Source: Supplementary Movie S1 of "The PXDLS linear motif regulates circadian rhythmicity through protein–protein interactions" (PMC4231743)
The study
The authors ask whether short linear protein motifs, in particular PXDLS, have a role in the circadian clock, using cultured cells and biochemical binding tests.

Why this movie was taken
It belongs to the single-cell recordings. Mouse NIH3T3 cells stably carrying the circadian reporter Rev-VNP (Venus yellow fluorescent protein, probably the grey signal) were transfected with a Cherry expression vector (probably the red signal) together with a peptide of three PXDLS motifs (PXDLS*3) or its mutated control. Cherry marks transfected cells; neighbours without Cherry are untransfected. The file has no labels, so which peptide is shown is unsure. Cells were synchronised with 100 nM dexamethasone and imaged by time-lapse fluorescence microscopy, stated as 72 h at one image per hour; the file has about 95 distinct frames, so its exact timing is unsure. Cherry was acquired only at the beginning and end, Venus throughout. Single field; no clock or scale bar.

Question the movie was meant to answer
How does reporter fluorescence in individual cells behave over time, in Cherry-expressing cells and in their non-expressing neighbours?

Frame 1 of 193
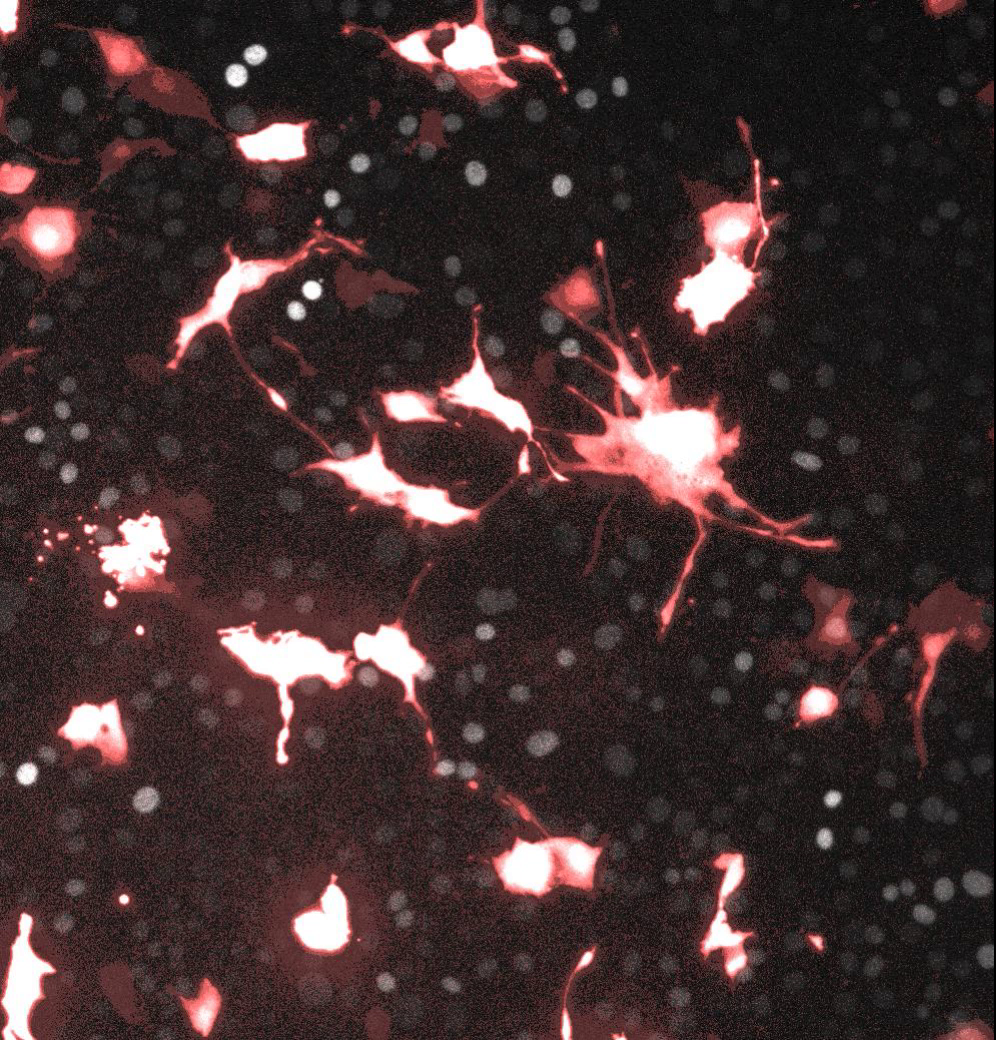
These NIH3T3 fibroblasts each carry their own circadian clock. From other work, CLOCK:BMAL1 activates E-box genes, including Rev-erbα and the Per and Cry genes, and PER and CRY proteins then return to the nucleus to repress it, closing a loop of roughly a day. Rev-VNP reads the Rev-erbα arm: its Venus is nuclear and short-lived (PMC2915961), so brightness should follow recent promoter activity with some lag. Dexamethasone resets the clocks together through the glucocorticoid receptor, which is thought to induce Per1. The PXDLS peptide probably competes for partners that bind this motif, such as the corepressor CtBP (PMC6068344); whether this film shows it or the mutant is unknown.

At the start, several hundred nuclei carry detectable Venus, most of them modestly and scattered ones far more brightly. One frame cannot establish phase or say whether this is high or low output, and the spread may reflect phase, reporter integration or expression level. Several bright nuclei sit in matched pairs, probably recent sister cells. Cherry fills cell bodies and long processes of a minority of cells, at levels from faint to saturating, indicating very uneven plasmid uptake. One Cherry-positive cell is broken into blebs and is probably dying. Strong Cherry masks Venus in its own nuclei, so transfected cells' reporter state cannot yet be judged.

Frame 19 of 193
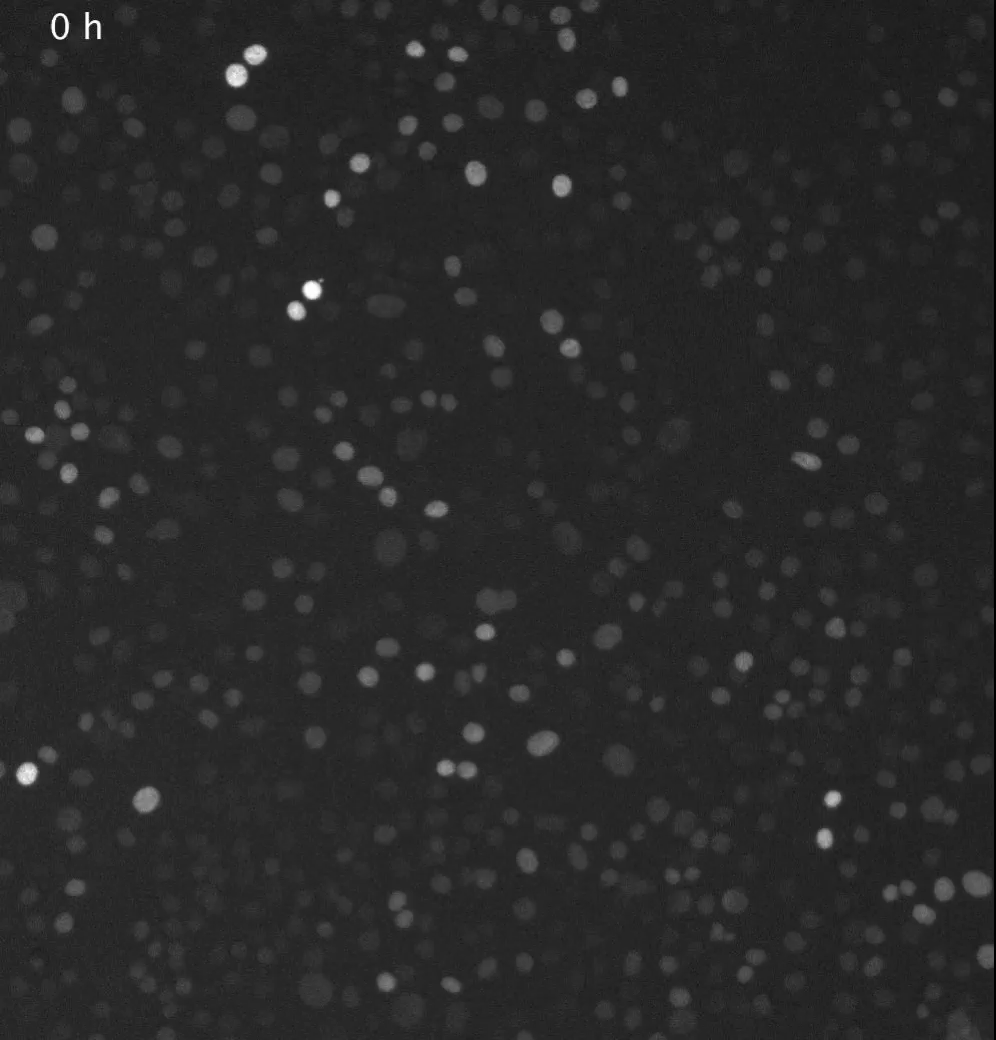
No circadian time has passed: the clock reads 0 h and the nuclei have not moved. With Cherry no longer overlaid, the reporter in the transfected cells can now be read. Venus sits in compact nuclei, and the outlines of even the strongest Cherry cells are absent, so Cherry leaks little into this channel.

Transfected cells begin with as wide a spread of Venus as their neighbours. The nuclei lying within the paired elongated Cherry cells near the centre, and within the cluster at the top edge, are moderately bright, while the huge, many-armed Cherry cell appears to hold one large, faint nucleus. That nucleus may be polyploid, with its Venus diluted, although an untransfected cell lying above or below cannot be excluded.

Transfection has therefore not uniformly silenced or boosted the reporter by this point. Whether the peptide alters the rhythm depends on how each nucleus changes over the coming cycles, and this baseline cannot show that.

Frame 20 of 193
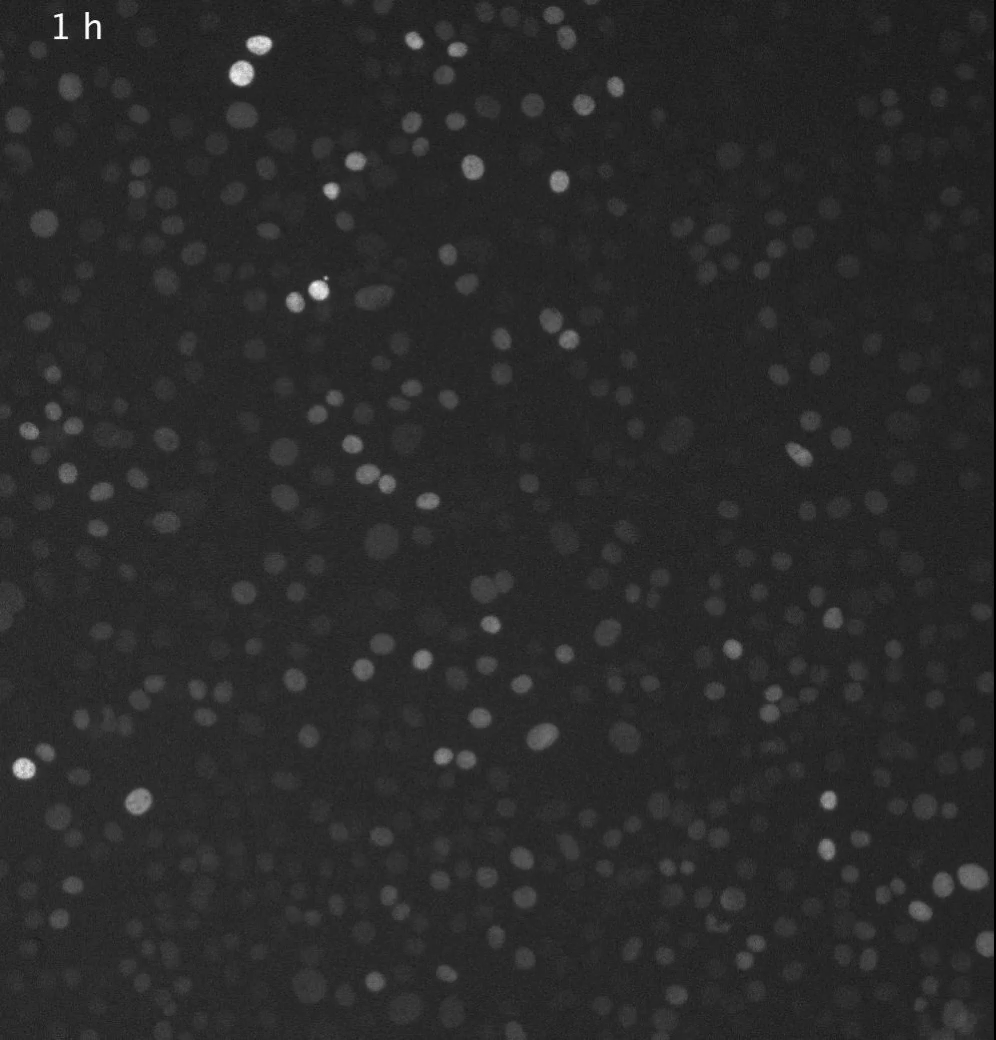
The fibroblasts keep crawling, while the population's reporter output changes little over this first hour. Individual nuclei typically shift by about a third of their diameter; part of this is a drift shared by the field, but the directions also differ and outlines change, as expected of motile cells.

The brightness ranking is largely preserved: the brightest sister-like pairs still stand out, and faint nuclei remain faint. One clear exception is the dimmer member of the bright pair in the upper left part of the field, which has already lost about a third of its Venus while its partner stays far brighter. A drop this fast in an intact nucleus shows how quickly this Venus can be cleared once synthesis slackens. Its persistence elsewhere therefore probably means that synthesis still roughly balances degradation, although lingering mRNA could also sustain it.

The bright nucleus in that same pair keeps a tiny Venus-positive body beside it as it moves, possibly a micronucleus. There is no sign yet of a coordinated clock response, or of a separate response in the transfected cells.

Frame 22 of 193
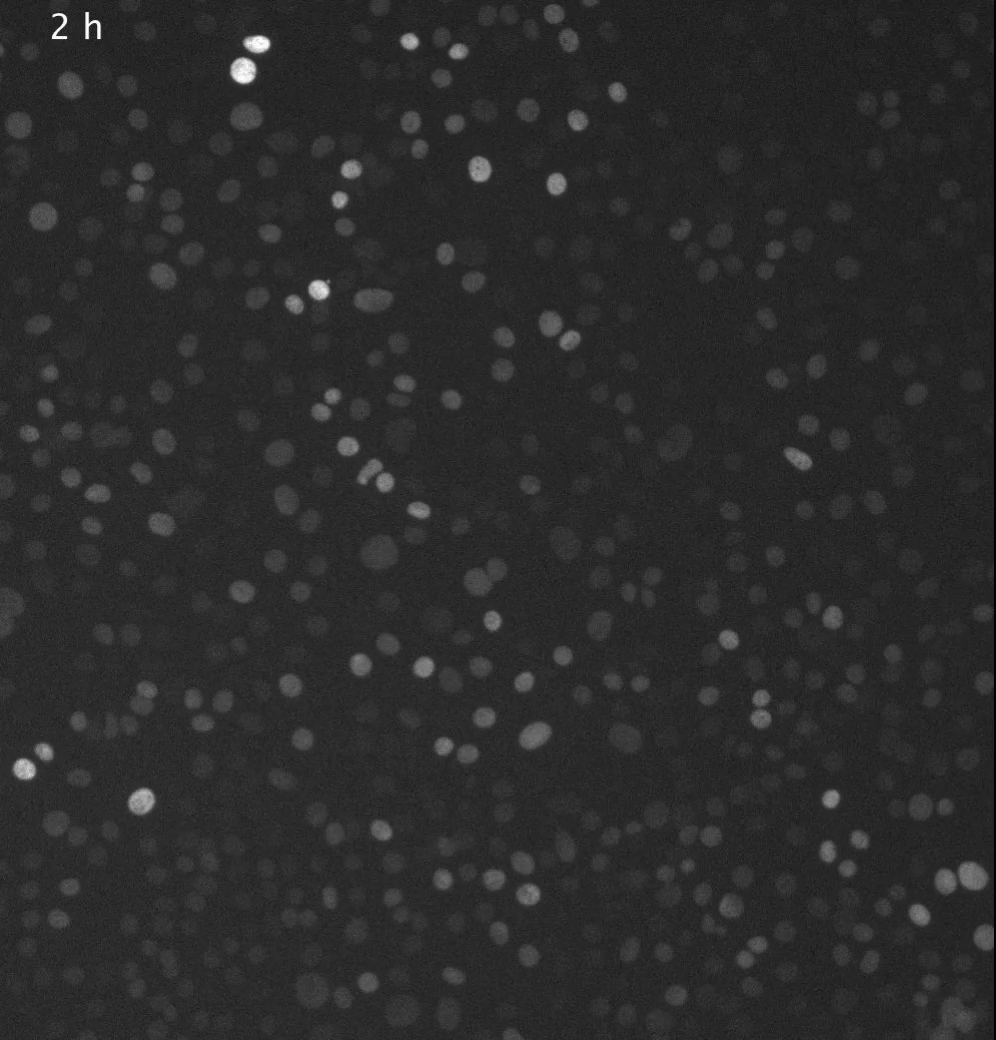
The reporter is beginning to diverge from cell to cell, with no common direction across the field. The dimmer nucleus of the bright pair in the upper left part of the field has now lost about half its Venus in two hours, while a round nucleus up and to the left of that pair and a bright one toward the top centre look somewhat brighter. Focus and nuclear flattening can produce the smaller changes, but a halving in an intact nucleus points to synthesis that has fallen behind turnover in that cell. These differences do not yet show clock phase.

The clearest event is mechanical: one nucleus left of centre, which lay inside one of the paired Cherry-filled bodies at the start and so is probably transfected, was a smooth oval an hour ago and is now narrow and pinched, with a small lobe at one end, beside its rounder neighbour. Its Venus remains confined, which argues against an open mitosis at this moment. The crawling cell is probably squeezing or bending its nucleus, though early fragmentation is possible. The possible micronucleus persists, fainter and closer to its nucleus.

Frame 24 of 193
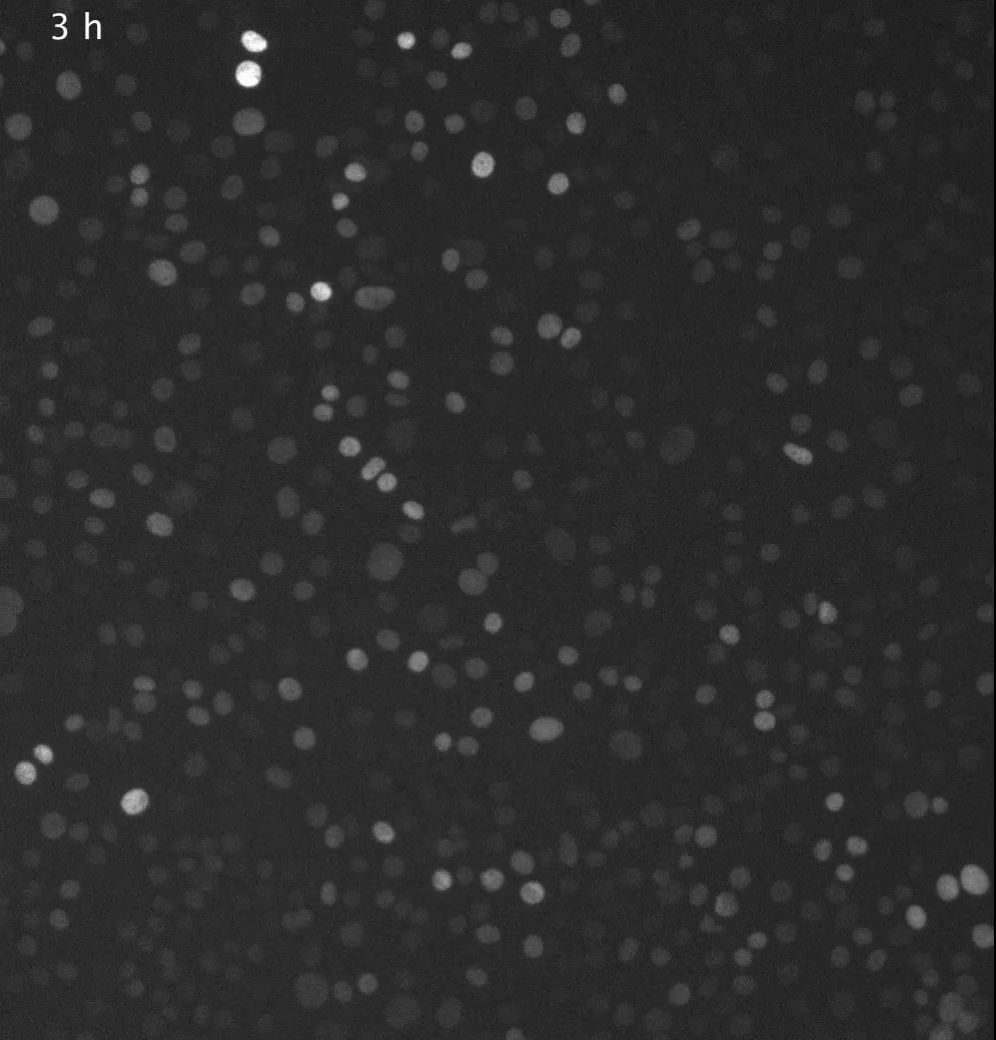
The fibroblasts are still reshaping their nuclei as they crawl, and the clocks show no shared swing in reporter output. The pinched nucleus left of centre has relaxed into a smoother, elongated oval with Venus still confined. That rapid recovery favours reversible bending or squeezing over the fragmentation I had left open. A fainter nucleus just below and to its right, rounded an hour ago, is now a narrow, uneven rod. Folding, squeezing or turning edge-on would explain it, and one frame cannot tell which.

Reporter levels keep drifting separately. The dimmer nucleus of the bright upper-left pair has faded again while its partner stays bright. If they are sisters, their Venus levels are now diverging, perhaps through unequal transcription or reporter turnover. The two brightest nuclei near the top hold or gain slightly, while one in the lower right dims. The possible micronucleus is no longer distinguishable; it may have faded, left focus or become hidden against its nucleus.

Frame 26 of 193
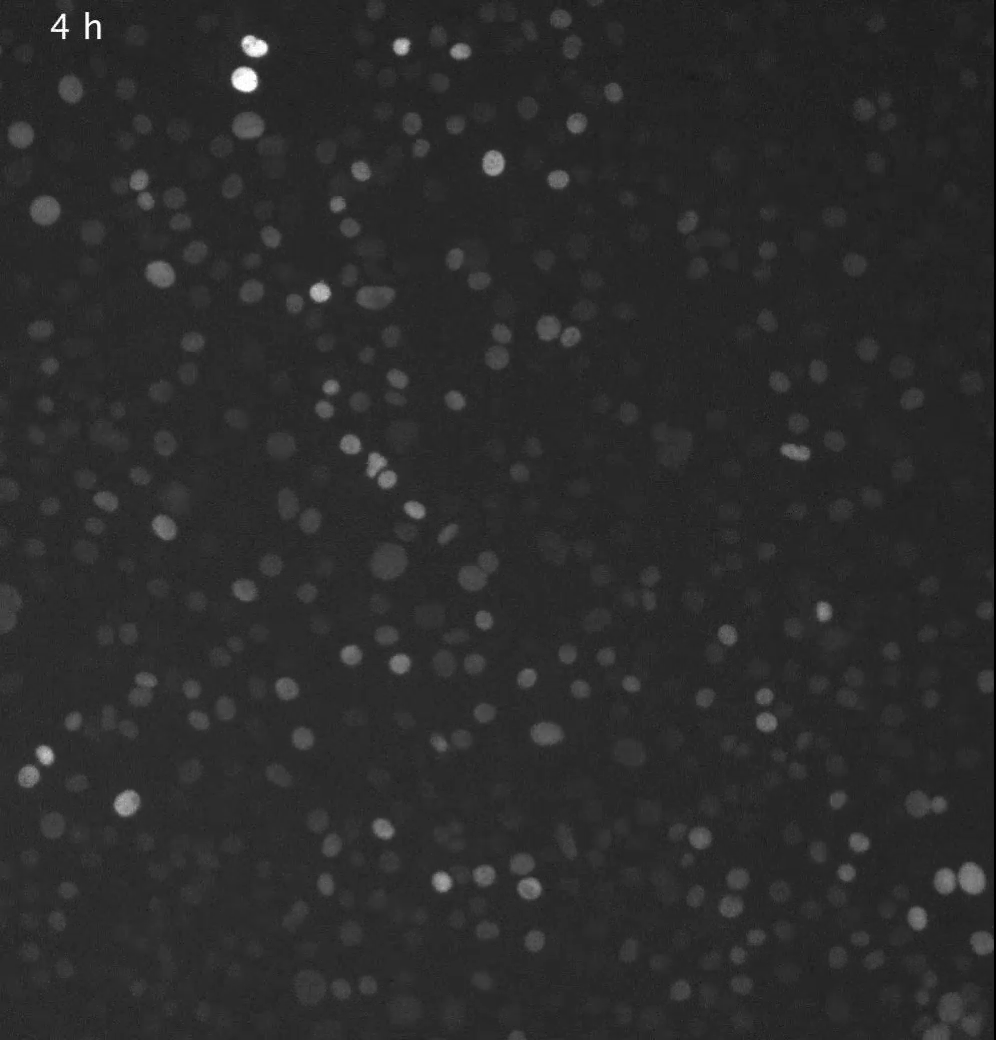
The fibroblasts are repeatedly deforming their nuclei while keeping the reporter inside, and the clocks still show no shared change in output. The nucleus left of centre that had smoothed out is lobed again, now with about three bulges. Its relapse makes my single squeeze-and-release explanation less secure: the nucleus may be unusually pliable and buckle under repeated cytoskeletal force, or it may be becoming persistently lobed. Venus shows no spread into the cytoplasm, so nothing here indicates open mitosis or loss of the nuclear barrier.

The rod-like nucleus below and to its right has swung round and become a smoother, short oval, which supports reversible turning or bending there. The upper nucleus of the very bright pair near the top has also acquired a notch, and the elongated bright one at right has become more irregular.

Most bright nuclei keep their rank. Several large, faint ones look dimmer and less sharply bounded, which could be a focus change.

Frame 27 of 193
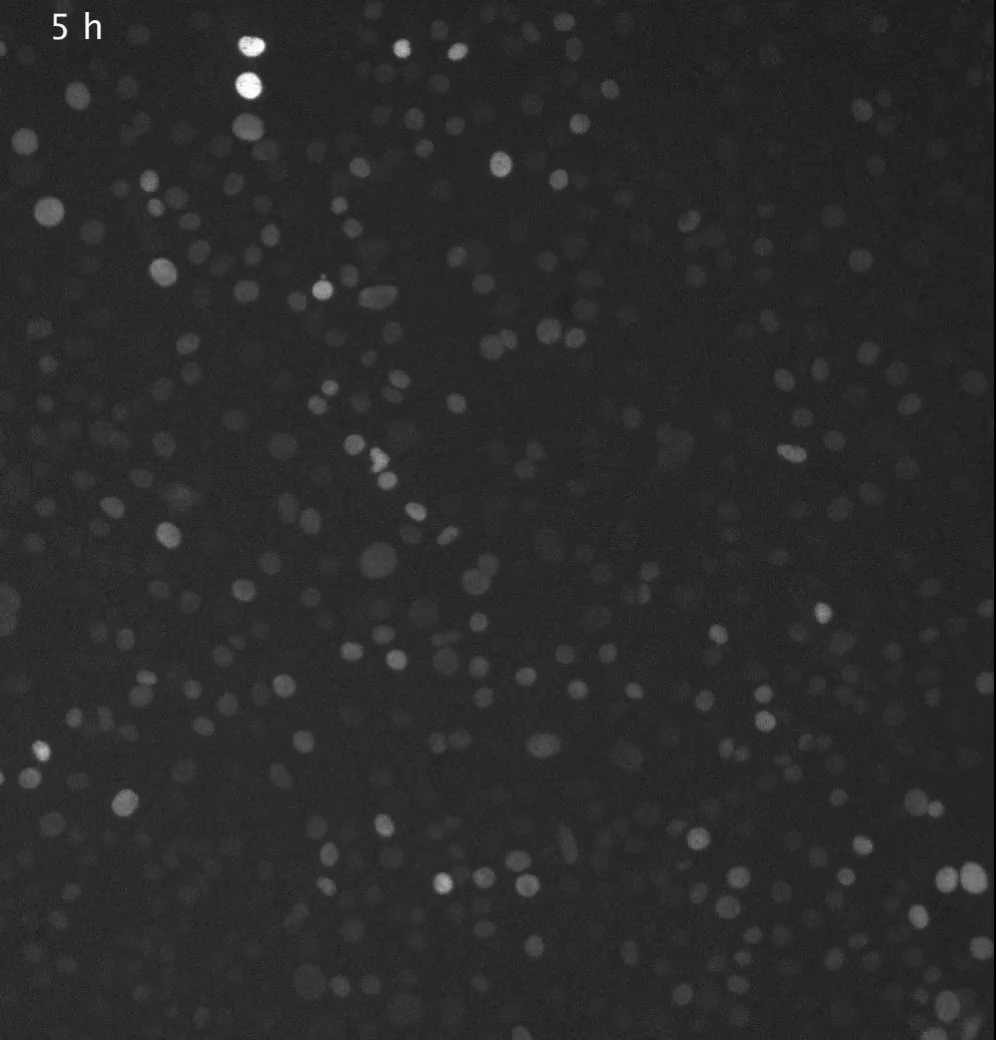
The reporter is now dimming together in most nuclei, not only in the upper left, where the brightest nucleus of the bright pair and several mid-level neighbours fade, but across the field. About four in five have lost Venus within the hour, typically by about a sixth. This is the first clear sign of a shared direction. Falling Rev-erbα promoter activity after the dexamethasone reset, with short-lived Venus decaying behind it, could produce it, but a small shift in focus or illumination could too. The next hours must show whether it continues.

The small Venus-positive body is visible again beside that brightest nucleus, so it had probably been hidden or out of focus rather than lost. A micronucleus remains the likeliest reading, although a bleb still joined to the nucleus is possible.

The lobed nucleus left of centre keeps its bulges and its Venus, which favours persistent lobing over a brief squeeze, whereas the elongated nucleus at right has smoothed. Below and left of the lobed nucleus, a large faint nucleus now looks diffuse and uneven; mitotic release of Venus is one possibility, defocus another.

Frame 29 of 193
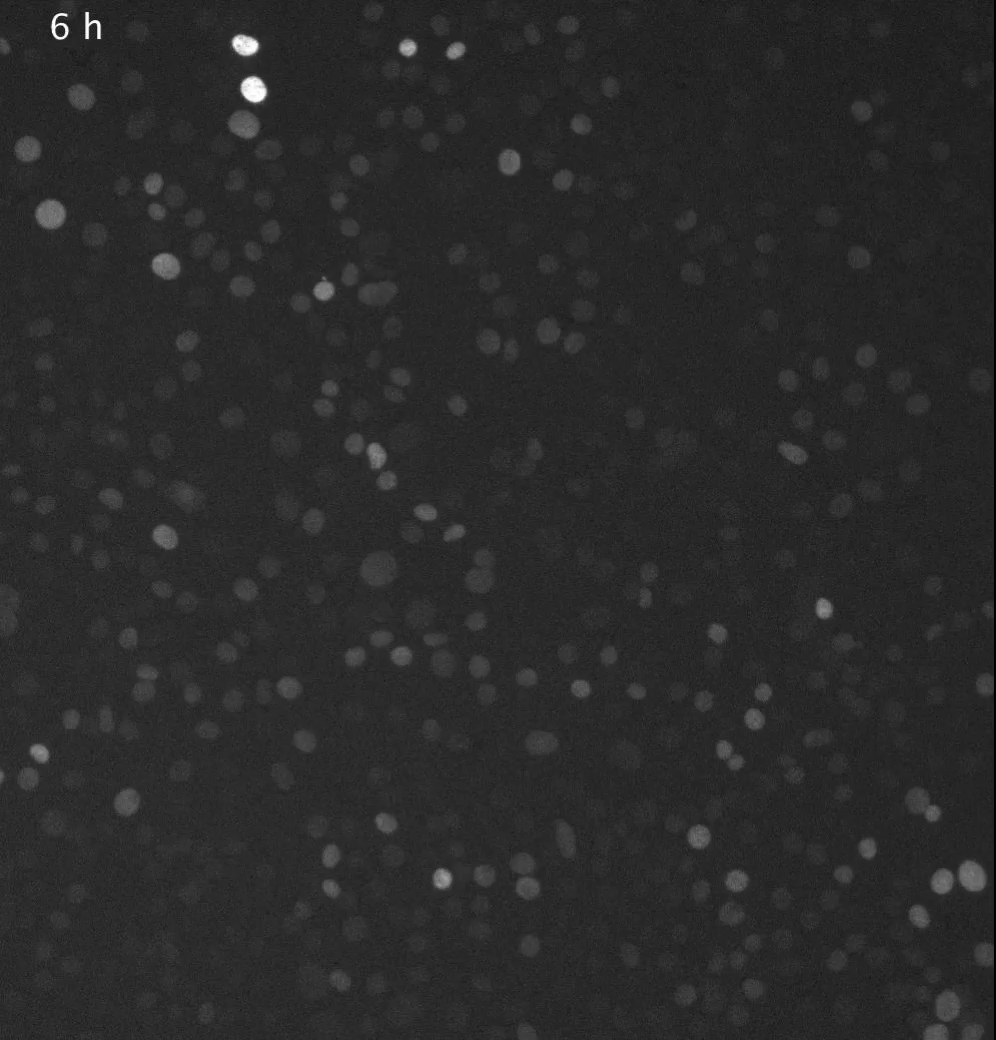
The shared fall in Venus has continued for a second hour, so it now looks more like a population response than the independent drifting seen earlier. The nucleus carrying the small body, several mid-level neighbours around it and the lobed nucleus left of centre are all dimmer but still sharply outlined, which argues against defocus. Falling Rev-erbα promoter output after the dexamethasone reset, probably through PER/CRY repression, would let short-lived Venus decay this way. Lower illumination or bleaching remains possible, and only a later rise would separate these from a clock trough. The brightest pair near the top is too close to saturation to judge.

The lobed nucleus has rounded into a notched oval, so my leaning toward persistent lobing was premature; reversible deformation fits better. The diffuse nucleus below and left of it is still blurred, with no daughter pair, which weakens the mitosis reading. The small body stays beside its nucleus, consistent with a micronucleus.

